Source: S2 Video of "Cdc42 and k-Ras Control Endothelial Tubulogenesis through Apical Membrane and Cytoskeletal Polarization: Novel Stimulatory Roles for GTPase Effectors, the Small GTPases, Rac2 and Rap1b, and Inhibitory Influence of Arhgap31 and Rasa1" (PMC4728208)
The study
The authors suspend human umbilical vein endothelial cells as single cells in 3D collagen type I gels, lower chosen proteins with siRNA, and test which small GTPases, their regulators and effectors take part in the formation of lumens and tubes.

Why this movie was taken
It is one of a series of real-time movies comparing control siRNA cells with cells treated with siRNAs against single proteins or pairs. Here the cells received siRNA against the small GTPase Cdc42. They are in serum-free medium with defined growth factors (the "Factors", including SCF, IL-3, SDF-1α and FGF-2). Single panel, greyscale transmitted light, 20X objective, no fluorescent marker; cells above or below the focal plane look blurred or bright. Filmed over 72 h; played at 7.7 frames/s. The interval between images is not stated, and no clock or scale bar is visible in the first and last frames.

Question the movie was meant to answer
How do endothelial cells with reduced Cdc42 behave in a 3D collagen gel over 72 h, in their movement, shape, contacts with each other and any lumen or tube formation?

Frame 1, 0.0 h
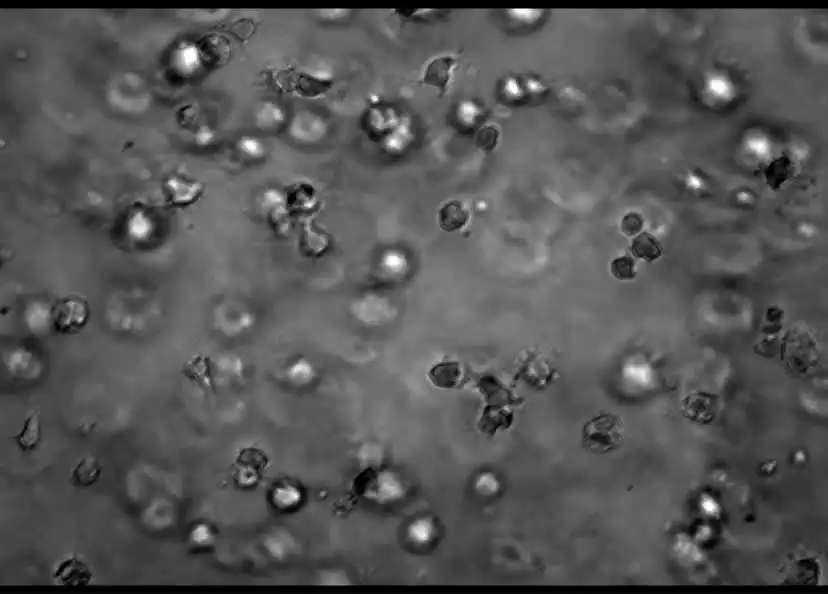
These human endothelial cells, suspended in collagen type I, are still near the start of assembly, mostly round and either single or in clusters of two to four. In control cultures described in other work, such cells grip collagen through α2β1 integrin, cut tunnels through it with the membrane protease MT1-MMP, join neighbours, and open a shared lumen, partly by fusing pinocytic vacuoles and delivering their membrane to an apical surface. The supplied factors support survival and morphogenesis without serum. Cdc42, when GTP-bound, acts in this programme through effectors such as Pak kinases and the Par6–Par3–aPKC polarity complex, linking actin and protease activity to lumen formation. The siRNA lowers Cdc42, probably without removing it, so the movie tests which steps fail: protrusion, migration, contact or lumen opening.

The cells have already begun engaging the matrix, since several carry short, ragged protrusions and a few near the top of the field are angular or elongated. Some clustered cells touch, but this could reflect seeding as easily as active joining. No multicellular tube or convincing lumen is present; the bright centres of many round cells largely reflect defocus and cannot be read as vacuoles.

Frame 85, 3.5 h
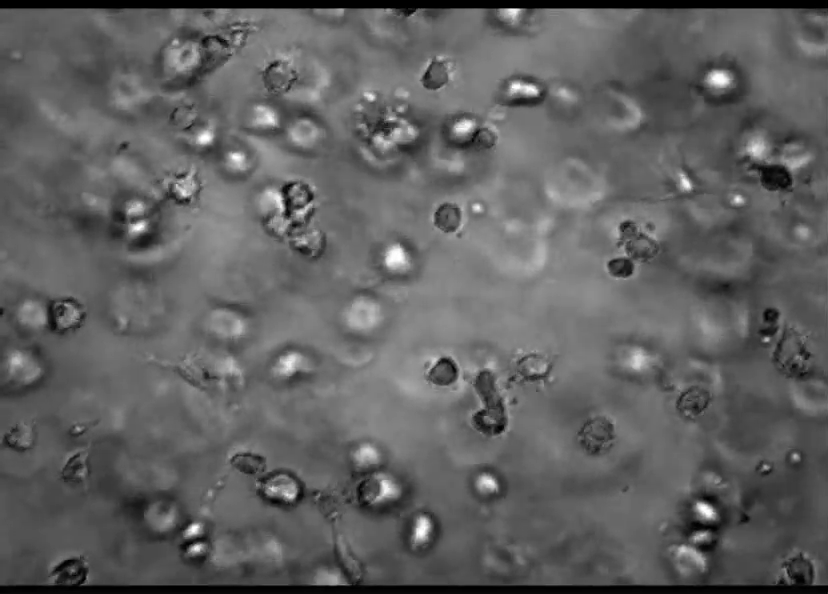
The Cdc42-depleted cells still push out and retract protrusions, so the machinery for gripping and probing collagen works at least in part, either on residual Cdc42 or through other GTPases such as Rac1. One cell near the lower edge has stretched into a long spindle, a cell at mid-left has sent out fine branched processes, and another at upper right now carries long, thin extensions. Many protrusions do not last: a cell at upper left keeps a thin process on its neighbour until about 2.2 h, lets go by 2.4 h, and is now spiky and compact with only a faint new link, while an elongated cell near the top has rounded up. The neighbour itself resolves into two bodies from about 1.4 h, either by division or because two overlapping cells move apart. Most other cells have barely travelled.

Contacts also form or tighten, as the cluster left of centre draws its lower cell in, probably by actomyosin pulling. No lumen is evident. The upper central cluster has broken into bleb-like fragments late in the interval, suggesting cell death, though vigorous blebbing is possible and one cluster does not establish a knockdown effect.

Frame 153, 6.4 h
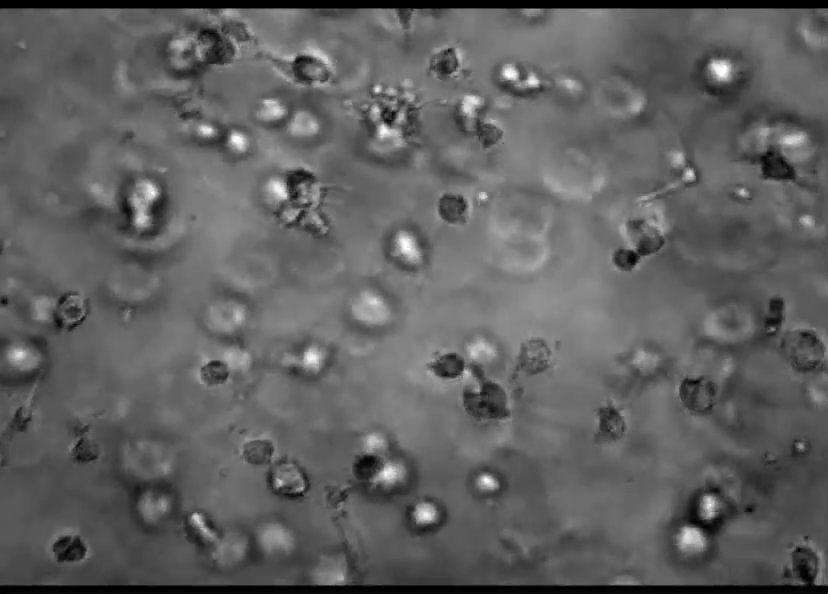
The Cdc42-depleted cells can complete contacts as well as probe the gel, so reduced Cdc42 has not blocked early assembly. The spiky cell at upper left that had twice reached for its neighbour now stretches against it by about 4.5 h and is drawn in until the pair forms one compact body by 6.4 h. Adhesion, probably through VE-cadherin, followed by actomyosin contraction would explain this. The cluster left of centre nearly loses its lower cell, holding it by a narrow neck, then pulls it back and sends fine spikes into the collagen. In the central group, the elongated cell shortens and thickens as its neighbour points toward it.

Protrusions remain short-lived: the branched mid-left cell rounds up, and the upper-right cell withdraws its extensions before sending one toward a nearby trio. A cell near the top travels a short distance, trailing a thin tail. The fragmented cluster persists, favouring death over transient blebbing. Cells are compacting into solid groups; no lumen is evident.

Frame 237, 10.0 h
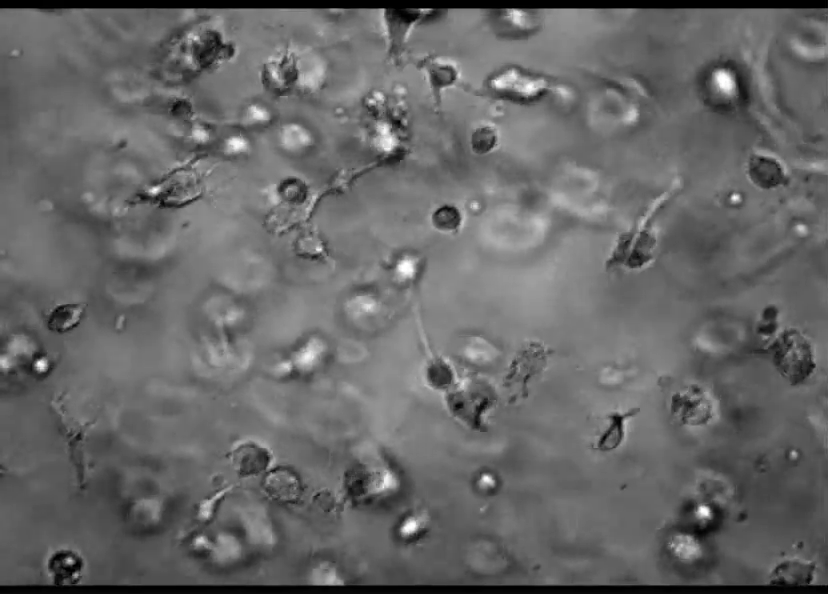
The Cdc42-depleted cells now reach across gaps as well as compacting in place, so long-range protrusion and contact are still possible at this level of knockdown. The cluster left of centre sends a thin process into the collagen by 7.6 h, withdraws it by about 8.6 h, then extends another that thickens and reaches the fragmented cluster by 10 h. A cell above the central group lengthens a slender process until it meets that group, whose two dark cells are drawn together. Actin-driven extension, integrin grip and actomyosin pulling, perhaps supported by Rac1 or residual Cdc42, would explain this.

Compaction is reversible: the pair that had rounded into one body at upper left stretches into a spindle with pointed ends from about 8.2 h. At upper right, the neighbouring cell's process docks on the trio by about 7 h, and the trio tightens into one compact body that stays tethered to that cell's long process, so the contact begun at 6.4 h has held.

Contacts are therefore being made without any convincing lumen opening; pale centres in a few single cells could be vacuoles or defocus.

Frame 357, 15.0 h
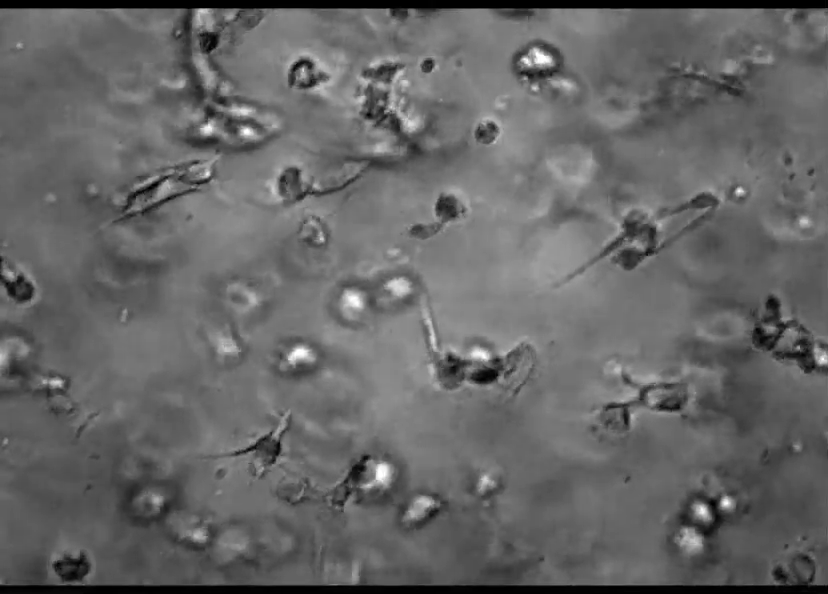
The Cdc42-depleted cells are now joining into small multicellular chains, so this level of knockdown still permits branching, directed reach and adhesion. The process linking the cluster left of centre to the fragmented one sprouts a side branch by about 10.8 h, which lengthens toward a round cell until 13.4 h and touches it by about 13.8 h. Within the next ten minutes the branch loses its base, and the freed strand stays with the round cell; by 15 h it has shortened into a lobe. So abrupt a switch suggests that the branch snapped near its base under tension and was pulled in, rather than that the round cell grew its own process.

At upper right, the compact body takes in the long process tethered to it by about 10.4 h, then a slender cell from its right joins it by about 13.4 h, and a new process grows from its far side. Two cells at lower right become bridged, and cells at upper left line up into a cord.

Pale interiors in the upper-left spindle and a lower-right cell could be early vacuoles or spaces, or just thin cytoplasm. The gap between strands at upper right is probably collagen. No continuous lumen is evident.

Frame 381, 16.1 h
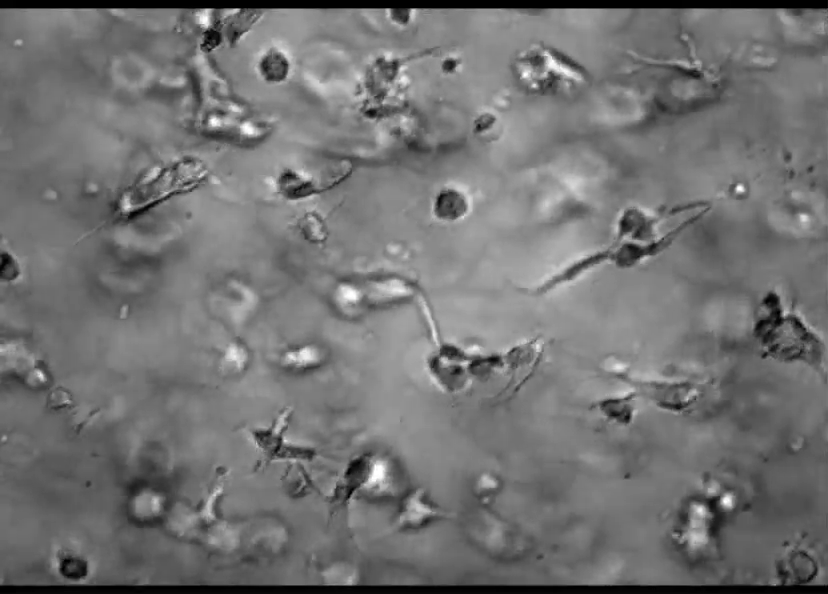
The Cdc42-depleted cells are losing contacts about as readily as they gain them, so at this stage the weak point may be keeping a connection rather than making one. The cell left of centre draws its process back from the fragmented cluster, leaving a blunt hook, and the round cell that once had a strand resorbs its last lobe slowly, becoming a sphere by 16.1 h. Actomyosin contraction after integrin grip fails would explain both. The bridge between the lower-right pair also thins.

Elsewhere cells do connect: above the central group, a rounded cell stretches between its neighbour and the group's slender process, making a nearly continuous chain. At upper right, the process leaving the compact body lengthens and thickens along its shaft, as if cell contents were moving into it. The star-shaped lower-left cell drops one long process and sends a thicker one the opposite way, so polarity can still be reset. The fragmented cluster now bears a thin strand, hinting that a cell within it may be alive. The upper-left spindle shortens and broadens, but its pale interior is still not a convincing lumen.

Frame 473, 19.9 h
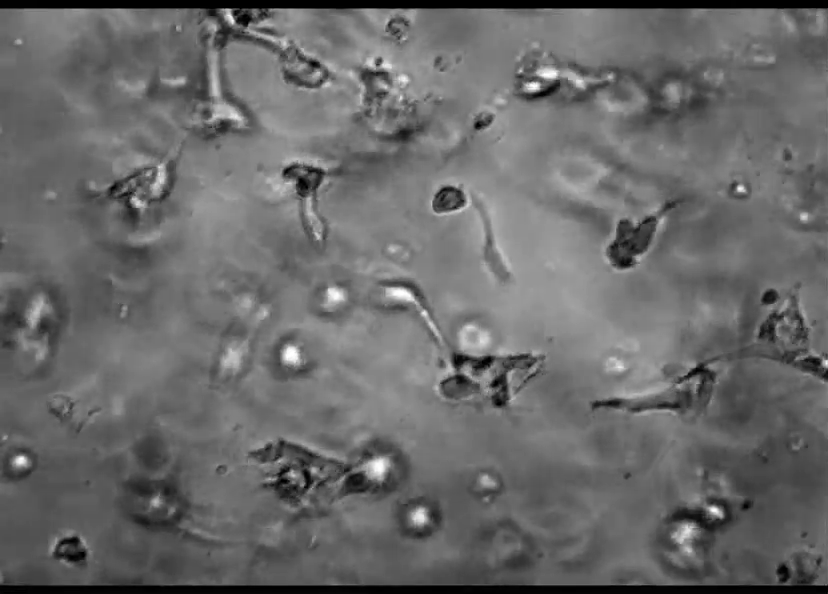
The Cdc42-depleted cells can still migrate through collagen and build small branched networks, but links remain unstable. The process trailing from the compact upper-right body since about 13.4 h proves to be a motile cell, or becomes one: its thickened part slides outward, its connection thins by 17.4 h, and it stands free as a Y-shaped cell by 17.9 h. It then drops its lower branch, comes against the isolated round cell at about 19.3 h and draws slightly away by 19.9 h. Branch selection of this kind probably reflects Rac-driven protrusion with actomyosin retraction.

At upper left, the spindle shortens, turns and sends a process that reaches the foot of the straight strand by about 18.3 h. The cord also reaches a round cell by about 18 h, and that cell elongates into a second arm. The lower-right pair joins and links to the group at the edge, so its thinning bridge did not mean separation. Meanwhile, the chain above the central group sheds its far cell, which rounds up.

The straight upper-left strand has a pale core, but refraction could produce this; no convincing lumen has opened.

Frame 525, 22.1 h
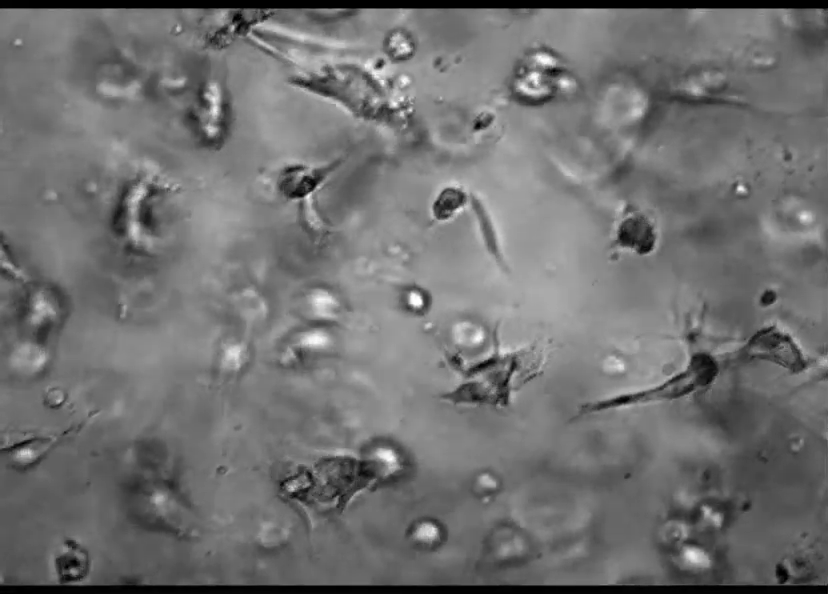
The Cdc42-depleted cells are still making contacts and then losing them, so their chains are coming apart faster than they stabilise. At upper left, the process that had reached the foot of the straight strand still touches it at 20.8 h but has been withdrawn by 21.2 h, and its cell becomes compact. The strand itself shortens from about 21.8 h and ends as a compact cell with no visible link to its former branch point, so its pale core was probably refraction through a cell rather than a lumen.

The slender cell above the central group rounds up within minutes at about 20.0 h, leaving a beaded thread. Such a fast collapse suggests failed adhesion under actomyosin tension. The compact upper-right body also pulls in its long process by about 20.7 h and is a round, lumpy mass by 21.8 h, whereas the slender cell that migrated out of it keeps its length beside the isolated round cell.

Some connections last: the other upper-left arm merges with the granular cell, and the lower-right chain stays linked while its middle cell thickens and sprouts fine spikes. No lumen is evident.

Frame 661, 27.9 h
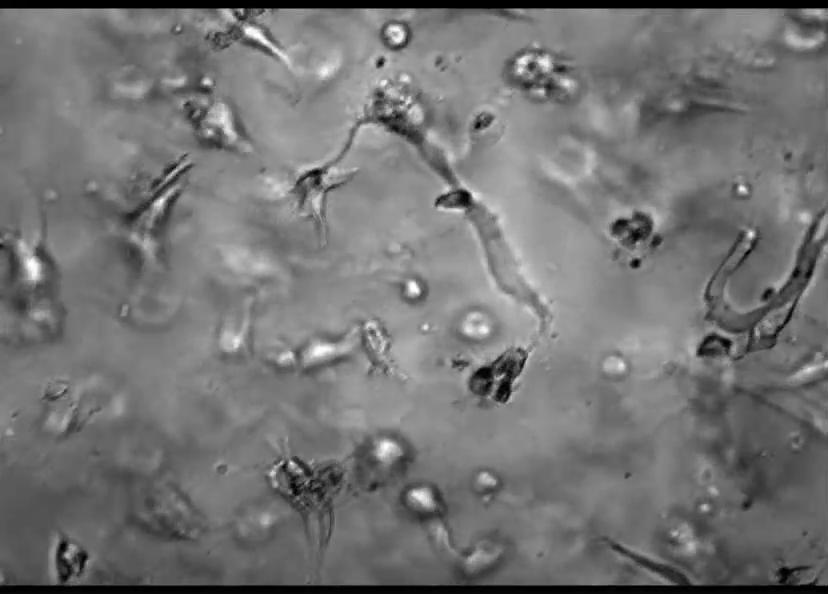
The Cdc42-depleted cells are now building broader, longer structures, so chain failure no longer dominates as it did at 22.1 h. The granular upper cell extends toward the dark round cell below and meets it, with the slender migrating cell beside it, by about 24 h. The slender cell lengthens, forks by about 25.6 h, then keeps the branch that reaches the central cluster by 26.4-26.8 h, and widens. Winning the matrix contact probably lets one branch persist under Rac-driven protrusion and MT1-MMP proteolysis.

The lower-right chain withdraws its long process and remodels into a smooth-walled U. This and the widened strand have paired edges around uniform interiors, making them the first credible lumen candidates, although flattened cytoplasm could look alike. Residual Cdc42 or other GTPases could support lumen opening.

Turnover continues: the granular cell loses its upper-left arm by 27.9 h, while the star-shaped cell to its left reaches it with a thin process. The compact upper-right body sheds dark fragments from about 24 h, suggesting that part of it is dying.

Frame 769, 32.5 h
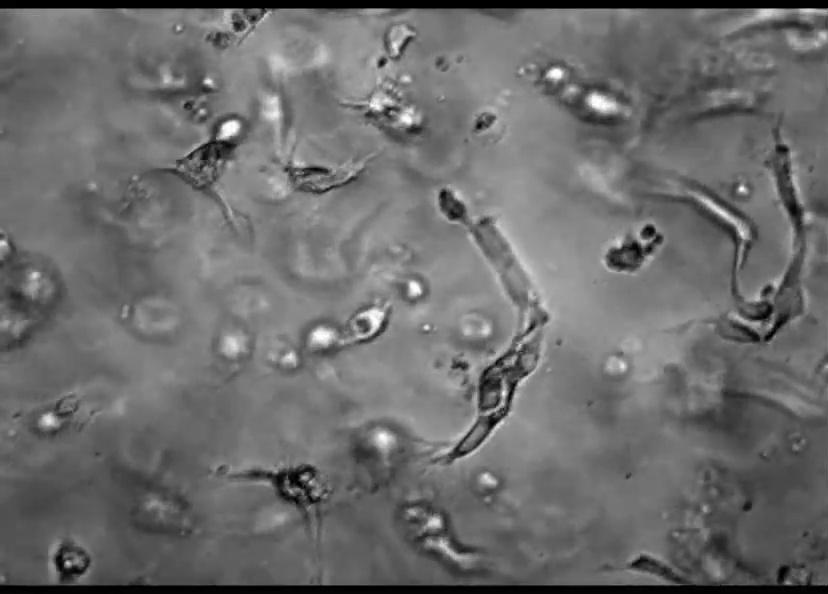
The Cdc42-depleted cells are putting their gains into one structure while dropping its upper anchor. The central strand thins near the granular cell and parts from it by about 30 h, yet its lower end widens into the central group, which stretches into a pointed chain. Fine spikes appear at the junction by 30.9 h, suggesting renewed matrix probing there. Tension from a strengthening lower grip probably helped break the weaker upper one.

The retained strand keeps parallel walls around a uniform interior, and the group below now shows pale, dark-walled compartments. These could be small separate lumens or gaps between overlapping cells; no continuous space joins them. Beneath the lower-right U, a small dark cell opens into a clear, dark-walled ring from about 28.3 to 29.2 h that is lost by 29.5 h, a possible large vacuole that did not last. The U itself weakens as a lumen candidate, because its left limb narrows to a thread and its base compacts.

Left of the central group, a cell reaches toward it, withdraws by 30.9 h, and then displays rounded, ring-edged compartments, plausibly vacuoles. If so, vacuole formation is not abolished, but joining them into a shared lumen remains unproven.

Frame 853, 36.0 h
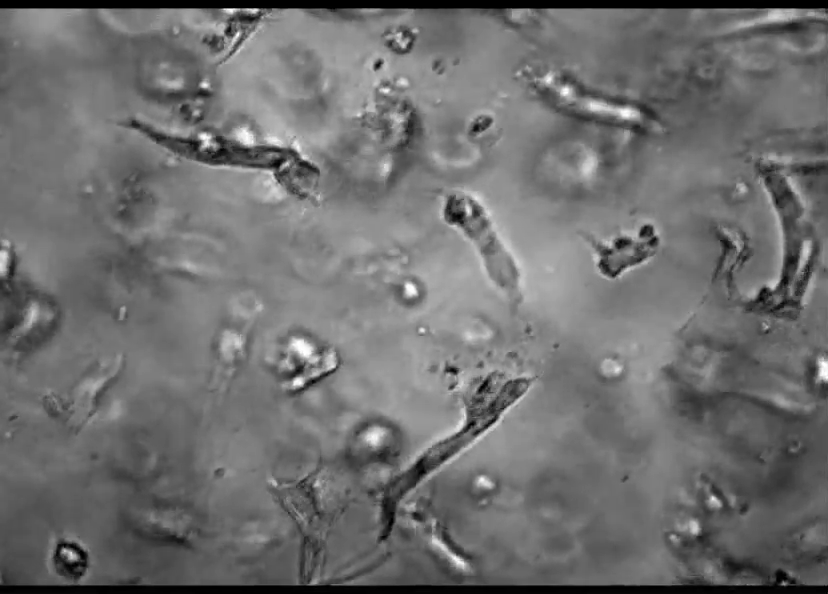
The Cdc42-depleted cells are breaking up and rebuilding tube-like structures, so the pale compartments seen earlier are not growing into one lumen. The central strand pinches into bead-like segments at 33.0-33.6 h, then rejoins the dark cell at its upper tip by about 34.2 h. Its lower end thins and has parted from the central group by about 35.2 h, so the firmer lower grip I inferred at 32.5 h did not last. Beading followed by shortening fits cortical contraction of a cellular cord, weakening the idea of a stable lumen.

The lower group loses its compartments as it lengthens into a narrow cord toward the star-shaped cell, now fan-shaped. Left of centre, the ring-edged compartment stretches and disappears, so any vacuole was transient. Matrix reach and joining persist: two upper-left cells bridge at 33.0 h and merge into a thick cord by 34.8 h.

The lower-right U nearly drops its left limb, while its base opens into a clear loop from about 34.4 h. The loop is closed and rounded at 34.9 h, lengthens by 35.4 h, then opens at one end and narrows to a slit by 35.9 h. Such a short life favours processes encircling collagen, though a brief lumen is possible.

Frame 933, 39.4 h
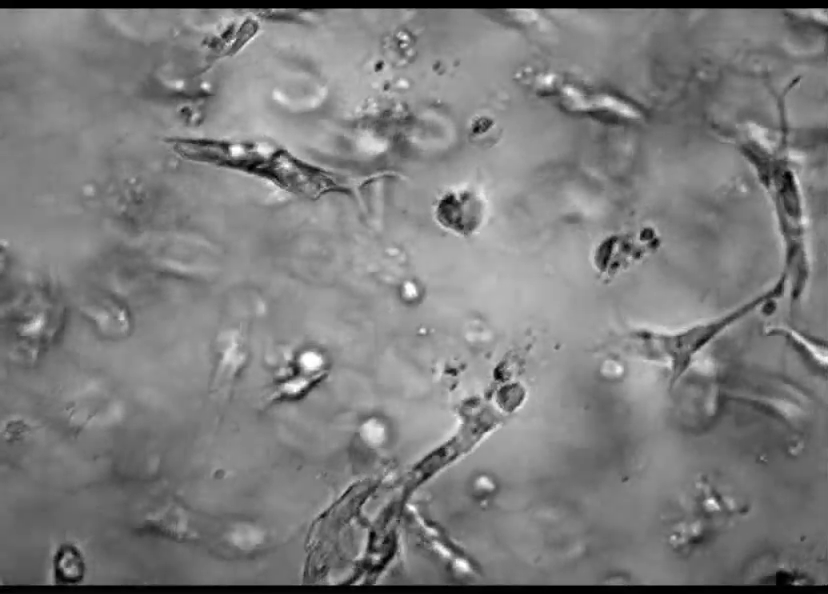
The Cdc42-depleted cells can still polarise and lead a chain through collagen, but their cords keep remodelling instead of hollowing out. In the right-hand U, the left limb spreads a broad process away from its old course by 36.5 h and lines up with the base by 37.0 h. It then spreads into a forked front while the stalk behind it thins, like a tip cell gripping matrix and pulling on its followers, probably through Rac1 or residual Cdc42. The last slit of the base's clear loop closes by about 36.4 h, so that space was transient or only a gap between processes.

The central strand shortens into a compact, spiky cell by about 38.2 h, which argues that its parallel walls enclosed cytoplasm rather than a stable lumen. The upper-left cord withdraws its rear as its front sends out fine branches.

The lower cord shifts toward the fan-shaped cell and joins it in a broader structure with pale, outlined spaces by 39.4 h. Its other end rounds into ring-edged bodies, possibly vacuoles or blebs; lumen opening remains unproven.

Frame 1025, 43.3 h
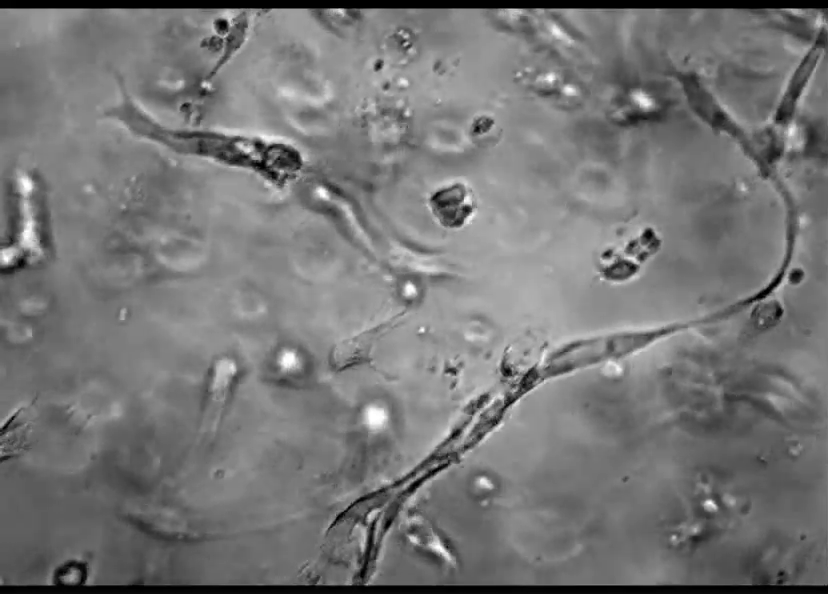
The Cdc42-depleted cells now join two separate cords into one long chain, so reduced Cdc42 still permits guided invasion and end-to-end assembly. The forked front of the right-hand chain drops its lower prong by 40.2 h, advances toward the lower cord, and is continuous with it by 41.3 h. Its followers stretch: the right limb thins sharply by 42.0 h, while its upper end splits into two arms. A tip cell pulling against anchored neighbours would explain this, perhaps along tracks cut by MT1-MMP.

The advancing segment keeps paired walls around a pale interior from 40.0 h, so it is the most persistent lumen candidate here, though flattened cytoplasm remains possible. The lower cord narrows, its broad outlined spaces shrinking, and does not show one shared cavity.

Contacts still fail elsewhere. The upper-left cord sends a long process downward from about 40 h, and by 43.3 h this lies as a separate strand while the cord's rear rounds; a spindle near the bend rounds up. Among the dark fragments left where the compact upper-right body broke up, a cell with fine spikes shows that something there is still alive.

